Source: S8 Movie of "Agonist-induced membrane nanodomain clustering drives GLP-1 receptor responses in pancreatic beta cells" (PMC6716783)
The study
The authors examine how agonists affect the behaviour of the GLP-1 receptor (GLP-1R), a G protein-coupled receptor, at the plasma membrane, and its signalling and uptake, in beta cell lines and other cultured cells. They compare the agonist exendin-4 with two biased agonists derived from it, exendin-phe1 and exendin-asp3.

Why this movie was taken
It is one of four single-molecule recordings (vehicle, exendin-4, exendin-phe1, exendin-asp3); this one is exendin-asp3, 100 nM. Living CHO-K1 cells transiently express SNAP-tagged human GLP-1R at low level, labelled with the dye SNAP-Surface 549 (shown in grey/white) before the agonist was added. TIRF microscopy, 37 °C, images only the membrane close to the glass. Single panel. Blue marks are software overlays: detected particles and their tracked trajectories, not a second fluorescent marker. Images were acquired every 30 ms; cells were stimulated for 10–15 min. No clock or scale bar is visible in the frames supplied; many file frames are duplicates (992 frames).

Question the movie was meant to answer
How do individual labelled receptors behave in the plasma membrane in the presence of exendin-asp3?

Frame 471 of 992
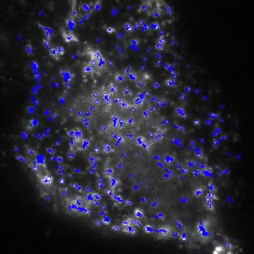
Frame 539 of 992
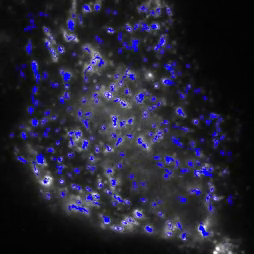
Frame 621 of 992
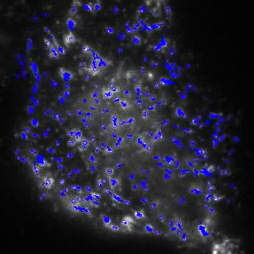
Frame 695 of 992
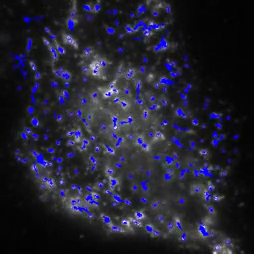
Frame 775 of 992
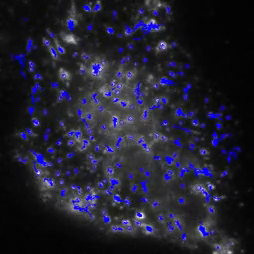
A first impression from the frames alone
A receptor-rich compartment repeatedly extends, branches, retracts and rounds up beside anchored foci. Seen: the patch stretches into a branched strand with a tail and an upper arm (about 471-566). It draws back (595-651) and collapses into one hazy focus, leaving a separate bead where the upper arm ended (679-695). It then opens into grainy spots and re-compacts more than once (736-991). Most surrounding foci keep their places, so focus drift of the whole cell does not explain it. Inference: a tubular sorting or recycling endosome just above the plasma membrane may be reshaping every few seconds and perhaps shedding a fragment while the surface receptors stay held. Known: internalised receptors can be sorted through endosomal tubules. A moving membrane fold could look similar.

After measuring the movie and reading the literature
Receptor patch shifts; its branches are mostly tracks
In one cell, a bright patch of labelled GLP-1 receptors really does rearrange over seconds near the glass, as the other bright patches measured also do, but its striking branches, their sudden collapse and the leftover bead are mainly tracking lines drawn by software.

The first reader saw a receptor patch stretch into branches, draw back, leave a bead and re-gather. This is one patch in one exendin-asp3 cell. What it is made of cannot be tested here: there is no organelle marker, no stripping of surface label and no membrane dye. I could only separate the fluorescence from the blue tracking marks.

The patch does rearrange. It is a granular cloud 4-5 um across beside the hazy cell centre. With drift no more than 0.4 px, its bright centroid ranges over 11.4 by 7.4 px from frame 453. A motionless image seen through the same marks, with matched noise, gives about 5 by 3 px. In overlay-free pixels an arm points to the upper left at 453-481; the core then shifts down by 625-649, partly returns, turns grainy and brightens again at 821-859.

The dramatic part is mainly drawn. The tree at 539-651 is in the blue mask. Overlay on the arm falls from 48 to 12 px between frames 661 and 663, while fluorescence there does not fall, and the bead does not brighten. Collapse and shedding are not supported.

The patch is not exceptional. It moved as much before frame 453. Nine of nine patches tested, five here and four in the exendin-4 cell, exceed the static null, and this one has the smallest y excess of the five. Its 1.5 s correlation is above the cell median. The exendin-4 patches move less, but that is one cell against one; vehicle and exendin-phe1 cannot be tested under their dense tracks.

Endosomal vesicles or tubules crowded near the glass remain the best guess (about 45%): label was applied before 10-15 min of agonist, and a mostly overlay-free streak lies beside the patch at about 560-690. Two measurements weaken it. The patch's brightness share is no steadier than that of other patches, so folding or depth motion stays possible. Its two halves move together only weakly (r 0.44 in y, 0.05 in x, n = 22).

The paper uses these movies for diffusion classes only; Fig 6D shows the patch in a still, without comment. The nearest paper opened, PMC5913239, already places this receptor in tubular recycling endosomes by electron microscopy and reports reduced recycling with exendin-asp3. What is left is a live record of one unidentified patch, and a practical caution: tracks drawn in crowded patches can look like membrane shapes.

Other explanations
1. Membrane fold, ruffle or change in membrane-glass distance, about 30%. For: dye also marks surface receptor; brightness share is not unusually constant; streaks also occur outside the tracked area in the exendin-phe1 movie, possibly retraction fibres. Against: many separate spots in the patch. Untested: membrane dye.

2. Surface clusters or coated pits appearing, fading and bleaching in a crowded area, about 18%. For: AP2-positive receptor clusters reported and shown (Figs 2I, 3E); half-patch displacements poorly correlated in x. Against: a broad bright core shifts along the patch.

3. One tubular sorting endosome that branches, retracts and sheds a fragment (first reader), about 7%. For: a real arm at 453-481. Against: later branches, collapse and bead follow the overlay; patch several um wide; no onset at 453.

4. Overlay alone. Main source of the sharp branches and their disappearance; not of all movement, since the static null gives under half the centroid range.

5. Stage drift: rejected, no more than 0.4 px.

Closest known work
Nearest: PMC5913239 (opened). Same receptor and agonists; electron microscopy places SNAP-GLP-1R in tubular recycling endosomes, and exendin-asp3 reduces recycling relative to exendin-4. Differs: fixed cells after 60 min, no live shape change. Its reduced recycling with exendin-asp3 does not favour a busy recycling tubule here. Left as new: only a live record, in one cell, of a receptor patch of unknown identity rearranging over seconds.

PMC3098849 (opened): live HeLa, transferrin-filled endosomal tubules extend and divide, actin-dependent; other cargo, confocal.

PMC7664906 (opened): electron microscopy counts GLP-1R in recycling endosomes or tubules; fixed beta cells.

PMC7921015 (opened): live HILO of GLP-1R-GFP internalisation; no tubules in the passages read.

PMC4786876, PMC4231307 (not opened; abstracts): SNX27-retromer recycling.

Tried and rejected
Stage drift. Duplicate kept frames: none. Patch as uniquely mobile: rejected; 9 of 9 patches exceed null and its y excess is the smallest in S8. Onset at 453: rejected. Shed bead: rejected. Constant brightness share as proof of in-plane motion: withdrawn, not discriminating. Coherent movement of the patch: weak, r 0.44 in y and 0.05 in x. First static null used noise slightly too low (SD 8); repeated with matched noise, same result. First clean montage off-centre, redone. Streak tip tracking jumped to the line end at some times, so only approximate length and duration are used. Cleaning failed under dense overlay in vehicle and exendin-phe1.

